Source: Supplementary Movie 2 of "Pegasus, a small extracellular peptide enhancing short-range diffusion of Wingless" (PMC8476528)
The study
The authors ask what Peg, an 80-amino-acid peptide encoded by a small open reading frame, does in Drosophila wing development, and whether it affects the distribution and signalling of Wg.

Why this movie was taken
It is the peg-null half of a FRAP (photobleaching recovery) experiment; Movie 1 is the wild-type half. A live wing imaginal disc from a wandering third-instar larva is cultured in medium. The only colour, green, is Wg fused to GFP, produced in the ptc-Gal4 domain after switching on expression 24 h before dissection. A rectangular region close to the WgGFP source was bleached with a 405 nm laser after the first z-stack. Seven-section confocal stacks (63x) were taken every 30 s; the file has 15 frames in a single panel, with no printed clock or scale bar. Whether the first frame is before or just after bleaching is not labelled.

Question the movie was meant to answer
Without Peg, how does WgGFP signal in the bleached region beside the source change over the following minutes?

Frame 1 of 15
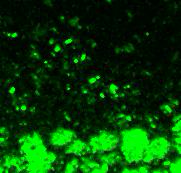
The ptc-Gal4 cells of this wing disc epithelium are making and exporting WgGFP, and neighbouring tissue that does not strongly express it already holds some of the protein. The producing cells, a row of tightly packed and mostly saturated profiles, differ in brightness, probably through unequal expression or because the optical sections cut them at different heights.

From other work, Wg is lipidated, escorted to the surface by Wntless, and spreads poorly by itself; glypicans such as Dally-like and Frizzled receptors hold it at cell surfaces, and receiving cells endocytose it. The discrete puncta beyond the source fit this picture: they are probably endocytic vesicles or surface clusters, which GFP alone cannot tell apart. They reach several cell widths from the source and are patchy, with few in the far tissue on one side. A faint haze between them roughly doubles toward the source; it could be extracellular Wg, unresolved vesicles or light scattered from the bright producers.

Bleaching silences the GFP without removing Wg, so returning signal would mainly report WgGFP arriving from the source or from unbleached neighbours. Here that movement is tested without Peg. Puncta persist right beside the source and no sharp-edged dark rectangle is evident, so this is probably the pre-bleach state, though one frame cannot settle that.

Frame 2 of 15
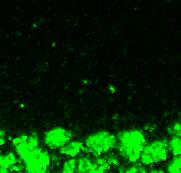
The receiving tissue has just lost most of its fluorescent WgGFP, while the ptc-Gal4 cells beside it stay bright. Dozens of puncta disappeared together within one interval, near and far from the source, and the faint haze between them dropped too. Endocytic degradation or unbinding would not clear so wide an area this abruptly and stop at the source border, so this is the 405 nm bleach. That confirms frame 1 as the pre-bleach state.

The Wg protein itself is probably still there, dark, on or inside the receiving cells. A few dim puncta remain close to where bright ones sat before, allowing for a slight tissue shift. They are probably incompletely bleached clusters or vesicles rather than new arrivals, although one interval cannot exclude rapid entry from the source.

These survivors set the baseline: without Peg, recovery has to appear as signal beyond them, supplied by the intact producing cells or by unbleached tissue outside the region or above and below it.

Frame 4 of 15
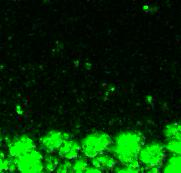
The peg-null receiving tissue has regained only a handful of WgGFP puncta one minute after the first post-bleach stack, under a fifth of the punctate signal it held before bleaching. Most of that gain came in the first 30 s. The haze between them has lifted slightly, by about as much far from the source as near it. The ptc-Gal4 cells remain bright, so supply is not obviously the limit.

One punctum about a cell width from the source brightened into a doublet within 30 s and persisted, drifting roughly with the producing cells. It is therefore probably held on or inside a cell, and gained WgGFP, met a second vesicle or came better into focus. Other puncta are transient: a cluster farther out appeared, then mostly faded or moved, while new ones showed up both near the source and at the far edge. The distant one more likely came from unbleached tissue outside or above or below than straight from the source.

This turnover makes the surviving puncta a less fixed baseline than I suggested. No front of signal is advancing from the source yet.

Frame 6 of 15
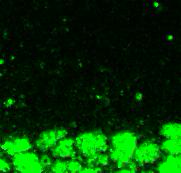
Two minutes after the first post-bleach stack, the peg-null receiving cells are still reshuffling a small number of WgGFP puncta rather than refilling: punctate signal is still about a fifth of its starting level. The ptc-Gal4 cells stay bright, yet the tissue just outside them remains nearly dark. The haze edges up only slightly and at all distances alike, so no pool of labelled Wg is building beside the source.

The doublet near the source separated into two puncta within 30 s, then left one irregular punctum with faint companions. Two neighbouring vesicles parting, with one moving out of focus or the pair rejoining, would explain this; frames 30 s apart cannot tell which. Another punctum near the source persists and drifts with the producing cells, as expected of Wg retained by a cell. The mid-field puncta fade, while a bright distant one came in from the edge of view, partly with tissue drift, so it is not evidence of spread from the source.

Slow release or slow extracellular spread could each explain the weak refill; without the wild-type comparison, it cannot be attributed to losing Peg.

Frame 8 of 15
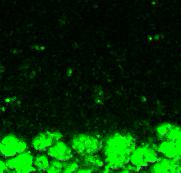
Three minutes after the first post-bleach stack, the peg-null receiving cells are still exchanging and moving small WgGFP puncta without building up a lasting pool. A bright pair flared between one and two cell widths from the ptc-Gal4 cells, beside a fainter fuzzy patch, lifting the punctate signal to nearly a quarter of its pre-bleach level, but 30 s later only dimmer spots remained there and the total had fallen back. Such a brief gain probably reflects vesicles or clusters crossing the imaged sections, or briefly meeting, more than steady delivery from the source.

The punctum I described as drifting with the producing cells has now shifted against their drift and dimmed, so it was probably moving within a cell, for example in an endosome, although replacement by another punctum is possible. The bright distant punctum has given way to a dimmer pair, and new puncta have appeared mid-field and farther out.

The haze creeps up slightly throughout the tissue and the source stays bright. Gains in puncta are local and soon offset by losses, with no graded refill from the source.

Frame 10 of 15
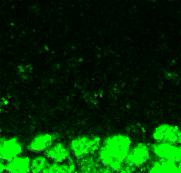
Four minutes after the first post-bleach stack, the peg-null receiving cells still show turnover of WgGFP puncta rather than refill, and the puncta now visible are mostly dimmer. The distant pair was gone within 30 s, while the bright mid-field punctum first dimmed by nearly half in place and then disappeared. Short-lived puncta came up nearer the source, and these in turn gave way to faint, fragmented clusters. Vesicles or clusters leaving the imaged sections probably explain much of this; imaging bleaching could add to the dimming.

One bright punctum between one and two cell widths from the source persists throughout, moving roughly with the neighbouring producers, so a cell is probably holding it. It can be followed back to the irregular punctum left by the earlier doublet, so some WgGFP stays put for minutes. Faint specks also partly outline a dark profile beside the ptc-Gal4 cells, perhaps WgGFP on a cell surface, though too weak to count as delivery.

The producers remain saturated, but several outlines changed, one from ragged to compact, probably through a shift in the optical section. With saturation hiding modest losses, continued brightness shows retained WgGFP, not its release rate.

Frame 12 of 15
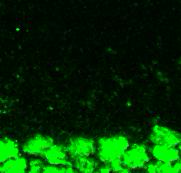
Five minutes after the first post-bleach stack, the peg-null receiving cells still turn over WgGFP puncta without accumulating them. The haze between puncta has crept above its level just after bleaching, but by a similar small amount near and far, so it does not trace supply from the source. The faint fragmented cluster mid-field gave way to a compact bright punctum within 30 s, but only dim spots remained there 30 s later. Clusters meeting briefly, or a vesicle crossing the imaged sections, would explain this better than lasting delivery.

The bright punctum I thought a cell was holding partly left the view with tissue drift and then fragmented and dimmed, so its retention is less certain. By contrast, a faint punctum near the ptc-Gal4 cells almost faded out, then one more than twice as bright stood at about the same place; it may be the same vesicle returning to focus, or a new one. A distal punctum persists but stretches into a dimmer streak, moving farther than the producers drift. This could be endosomal transport.

One producer now tapers toward the receiving tissue, with weak signal just beyond its tip: perhaps surface WgGFP or a protrusion, although a shifted section could look similar. Still no refill advances from the source.

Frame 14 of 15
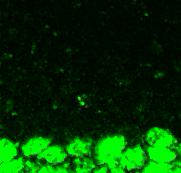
Six minutes after the first post-bleach stack, the peg-null receiving cells still hold WgGFP only in scattered, mostly short-lived puncta, about a tenth of the pre-bleach punctate signal, with no gradient building from the source. The faint haze continues to creep up, evenly across near and far tissue, as thinly spread WgGFP or a rising imaging background would both do. The brightest punctum within little more than a cell width of the ptc-Gal4 cells vanished within 30 s. A mid-field one flared and largely faded, and a bright pair then appeared closer to the source. A blurred patch lay near that site beforehand, so the pair may be existing vesicles or clusters coming into focus or meeting, though new delivery remains possible.

One patch about two cell widths out persisted throughout, condensing from a streak, and is probably held on or inside a cell.

The tapering producer rounded up within 30 s and the signal beyond its tip disappeared, so a stable protrusion now looks unlikely; a section shift or brief shape change fits better. Its mottled interior probably reflects WgGFP-poor organelles or nucleus entering the section, rather than secretion emptying the cell.

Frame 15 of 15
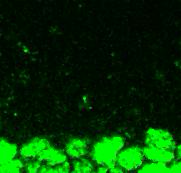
The peg-null receiving cells end the recording, about six and a half minutes after the first post-bleach stack, without a refill of WgGFP puncta: only scattered ones lie beside the bright ptc-Gal4 cells, and punctate signal is back near its level just after bleaching. The haze has risen steadily but evenly; far from the source it is back at its starting level, while close to the source it has regained only about half its loss. Supply from the producers should do the opposite, so this rise is either very thinly spread WgGFP or imaging background. The pair near the source became one elongated punctum with a small dim companion, so this WgGFP probably stayed with a cell while its vesicles or clusters rearranged. A faint punctum closer to the source also held its place. The patch I called persistent faded to a blur, weakening the case for its retention, while a distal cluster brightened near an earlier faint streak, too far out to suggest a front from the source.

One producer now shows a bright rim around a darker centre, consistent with WgGFP in secretory compartments around a nucleus.

Slow export, poor extracellular spread or rapid clearance could each keep recovery low. If wild-type tissue refills faster under matched conditions, that would support Peg helping Wg move or persist outside producers.

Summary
The ptc-Gal4 cells make WgGFP, and the peg-null cells beside them hold the exported protein in scattered puncta, probably endosomes or surface clusters. Frame 1 shows the pool built up since expression was switched on 24 h before dissection: dozens of puncta reaching several cell widths from the source, over a faint haze. By frame 2, the next stack, bleaching had removed about nine-tenths of the punctate signal while the producers stayed bright. I count time from frame 2. Punctate signal reached just under a fifth of its starting level by 1 min (frame 4), peaked at nearly a quarter at 2.5 min (frame 7), then fell to about a tenth by 5 to 6.5 min (frames 12–15). Most puncta appeared, moved and faded within a stack or two, although one bright punctum near the source could be followed from frame 2 to frame 11. The haze between puncta rose slowly and evenly. The producers kept abundant WgGFP, so a local store was available, although saturation hides modest changes and brightness does not measure secretion.

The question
Without Peg, WgGFP puncta in the bleached tissue recover briefly and partly, then decline, leaving little net recovery after 6.5 min and no front or gradient from the source. The haze does recover some signal, about half of its loss next to the source and all of it far away. A gain so even is not what delivery from the producers should look like; it may be thinly spread WgGFP or a rising imaging background. Local gains in puncta cannot be assigned to newly released Wg, because vesicles may move between sections or arrive from unbleached tissue. The wild-type disc in Movie 1 behaves differently: after a similar loss, its puncta regain about half of their starting signal within 1 min and roughly two-thirds to three-quarters by the end, and they gather beside the source. This contrast supports Peg helping Wg leave the source, spread or persist. It remains one disc of each genotype, with different display settings, a more saturated wild-type source and tissue drift only in the peg-null disc, so replicates are needed, and neither movie separates export, spread and clearance.

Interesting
First, the receiving cells exchange puncta within 30 s while their total stays low (frames 4–15). WgGFP may be trafficking rapidly inside cells while little net supply arrives. The late decline could be clearance, imaging bleaching or a focus change. Confidence is moderate for turnover, low for cause. Faster volumetric imaging with Rab5 or Rab7 markers and extracellular Wg staining would separate endosomes, surface clusters and focus changes.

Second, puncta appear far from the source without an intervening front, as in frames 4 and 15. They could be lateral arrivals, vertical movement or transport on cell extensions. Confidence in any route is low. Photoconvertible Wg activated only in producers, with a membrane marker, would test origin.

Third, the border between producers and receiving tissue stays abrupt. From other work, ptc-Gal4 expression ends sharply at the anterior–posterior compartment boundary and grades off anteriorly, so the receiving cells may be posterior. Confidence is low, since saturation can sharpen an edge. Engrailed and Ci staining would tell. Matched sides matter when comparing genotypes, because GFP-Wg made in the dpp domain recovered faster after bleaching on the posterior side than the anterior (PMC4216105).

